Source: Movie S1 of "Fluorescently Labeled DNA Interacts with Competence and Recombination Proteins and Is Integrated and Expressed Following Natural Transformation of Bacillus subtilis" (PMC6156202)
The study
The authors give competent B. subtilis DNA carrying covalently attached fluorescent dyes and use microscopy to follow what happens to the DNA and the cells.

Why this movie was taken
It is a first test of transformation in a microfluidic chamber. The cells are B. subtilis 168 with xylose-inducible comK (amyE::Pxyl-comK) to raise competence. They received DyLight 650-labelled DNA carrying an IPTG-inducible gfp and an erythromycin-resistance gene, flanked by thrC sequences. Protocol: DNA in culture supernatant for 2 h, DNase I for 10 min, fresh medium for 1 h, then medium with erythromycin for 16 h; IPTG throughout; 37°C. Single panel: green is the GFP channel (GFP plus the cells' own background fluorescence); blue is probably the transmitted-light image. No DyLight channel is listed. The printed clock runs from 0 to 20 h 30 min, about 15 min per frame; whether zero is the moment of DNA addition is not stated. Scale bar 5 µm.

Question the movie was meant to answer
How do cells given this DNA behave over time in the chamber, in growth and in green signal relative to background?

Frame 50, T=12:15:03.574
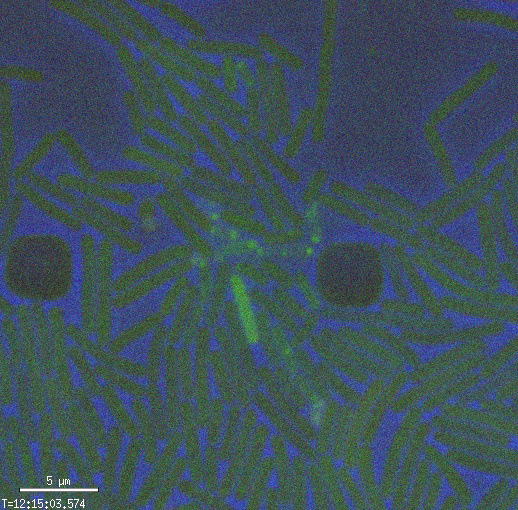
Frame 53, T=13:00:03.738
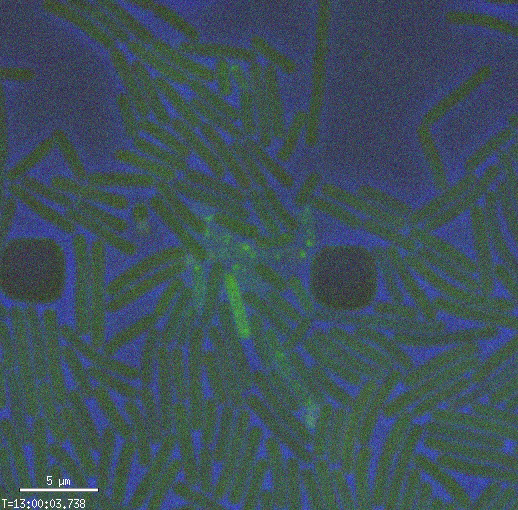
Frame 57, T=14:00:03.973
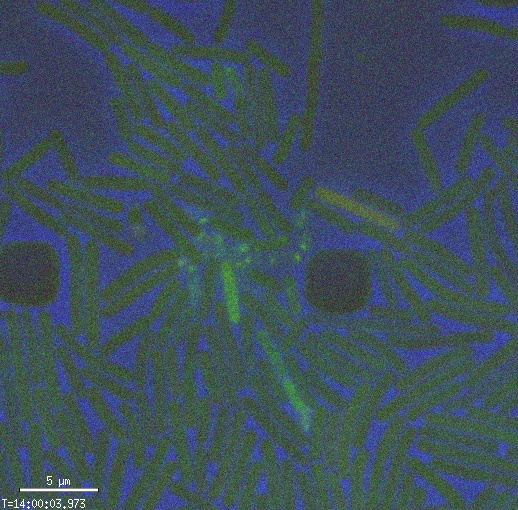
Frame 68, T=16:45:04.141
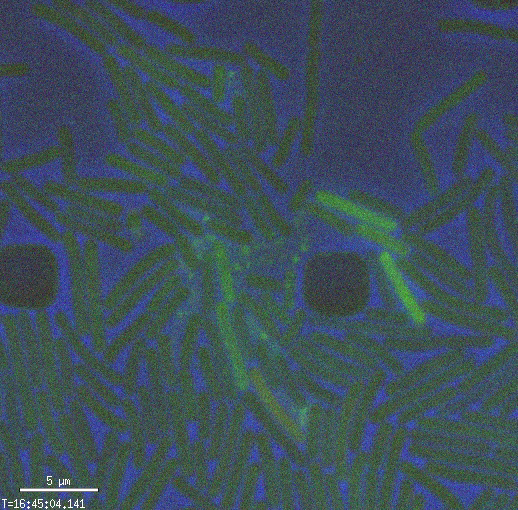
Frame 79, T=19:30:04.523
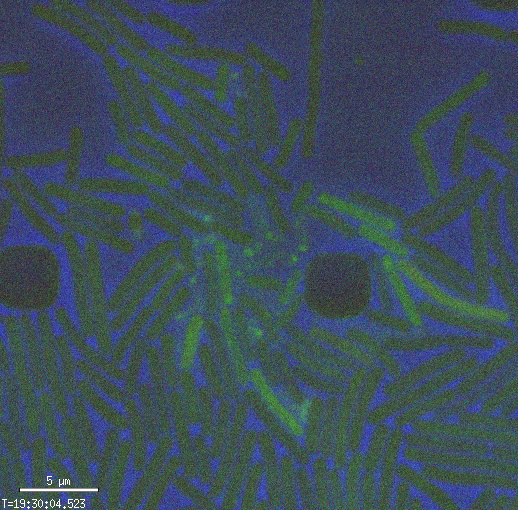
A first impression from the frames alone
Arrested rods switch on a non-GFP signal first, then brighten in the GFP channel. Seen: at least six separate rods gain a diffuse signal distinct from GFP along the whole cell within one or two frames. That signal fades over roughly 0.5-2 h while the GFP-channel signal climbs and takes over, with no visible elongation. Known: erythromycin blocks translation in sensitive cells, so late new GFP is not expected in them, and GFP alone should not start with a long-wavelength signal. Inference: this may be a stereotyped terminal or stress state, such as a redox, flavin or porphyrin change, or dye entry at depolarisation followed by another fluorophore. Slow GFP production in non-growing transformants, after an unrelated early event, also remains possible. The fixed order is not explained by the background.

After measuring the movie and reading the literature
Resting bacteria flash red while brightening green
In one movie, seven of seven Bacillus rods picked out by a late red flash also brightened in green at about the same time, with the red peaking first and the green later; no control movie tests why.

No control can decide the cause, and part of the original claim is wrong. The no-DNA movie has no fluorescence, two others have the wrong length or colours, and the one with suitable channels has 18 frames and shows no late red flash. And red does not come on first: green starts with it in two of seven rods, one or two frames earlier in four, and one frame later in one.

What remains is real. Late in the movie, when the field is nearly static, a detector that looks only for new red found seven rods lighting along their length between frames 42 and 77; with its sign flipped it found only these same rods fading or moving. The peaks are 13-31 units over a baseline spread below 1. Red peaks before green in seven of seven, though by one frame in the first rod, and falls below half in 45-120 minutes in six of seven; the movie ends too soon for the last. It is not leakage from green: two rods that brightened in green at frame 40 gained almost no red. The same two rods show that green can also rise without red, so the pair is not a rule for all green rods; the seven were chosen by their red.

The simplest account is that one sudden event starts two signals with different lifetimes. A stress or terminal change of permeability, potential or redox is my best guess at about 40%, but that is inference. Four rods with clean baselines keep their darkness at onset, so they do not lyse then; the other three are too noisy to say. Later darkness falls in some. The rods lie closer together than random pixels (p about 0.01, post hoc), but distance to dying cells was not tested.

Rivals stay open. A cell's own labelled DNA is unlikely for five rods, whose red exceeds the brightest DNA focus, but not clearly for two. Leftover dye entering leaky cells, porphyrin, or slow GFP in transformants are possible. Earlier in the movie weak red on many cells followed a green rise, the opposite order.

The paper's figures for these experiments (Fig 5 and 6) and text do not report it. The nearest paper opened, on stressed E. coli, describes green brightening that needs protein synthesis and is absent under tetracycline, so it does not transfer simply. New is only the paired time course in seven rods of one movie. Deciding experiments: labelled, unlabelled and no DNA, with and without drug, imaged in Cy5 and GFP with a potential dye and spectra.

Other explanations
1) Own imported DyLight DNA released or dequenched, about 8%. Integrated burst red is 6,500-48,000 units vs about 1,160-1,480 for a median DNA focus. Against the brightest focus (about 8,300), only 5 of 7 bursts are clearly larger (about 1.8-5.8 times); C59 is similar and F74 smaller. So a cell holding several or quenched foci is not excluded for those two.
2) Leftover dye or labelled debris entering leaky cells, then bleaching, about 17%. Loss over 3-8 exposures is faster than the 10-20 exposures quoted for dye bleaching, but of the same order. No late dye haze seen. Does not explain green alone.
3) Real GFP made in transformants plus a separate red event, about 18%. For: slow green rise over 1-3 h and GFP in non-dividing cells reported. Against: red and green start together in 7 of 7 (within two frames), although the cells were chosen on red.
4) Endogenous porphyrin bleached by light, about 10%. Search-entry support only; green unexplained.
5) Bleed-through, overlap or display scaling, under 5%.
6) Other or unclassified, the rest.

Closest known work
Nearest opened: PMC6092379 (passages). Same: stressed bacteria brighten in green. Different: E. coli, flow cytometry, bactericidal drugs; none under tetracycline; no transient red pulse in the passages read. What is left as new is only the paired time course, a red pulse with a later green peak in single B. subtilis rods; the cause is not established.
PMC6156202 (opened): source; rare GFP only.
PMC3247844 (not opened, abstract): cyanobacterial viability from red chlorophyll and green autofluorescence; different pigment.
PMC10991733, PMC11904688 (not opened, search entries): bacterial coproporphyrin; possible source of red only.
Five searches found no match; a shallow search.

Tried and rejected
Phase-correlation registration failed on a version error; pillar registration and two local trackers were used, agreeing except for small differences; both show the A42 step at frame 45 and a D61 step at frame 69 that may be position jumps. Bleed-through rejected as the source of the red peak. Own imported DNA made unlikely for 5 of 7 rods only. Results against a fixed rule: green-only rods at frame 40; and field-wide weak red on cells at frames 10-12 and 19-20, the second following a green rise at frame 18, the reverse order. That may be the erythromycin switch or a focus change; timing is inferred.

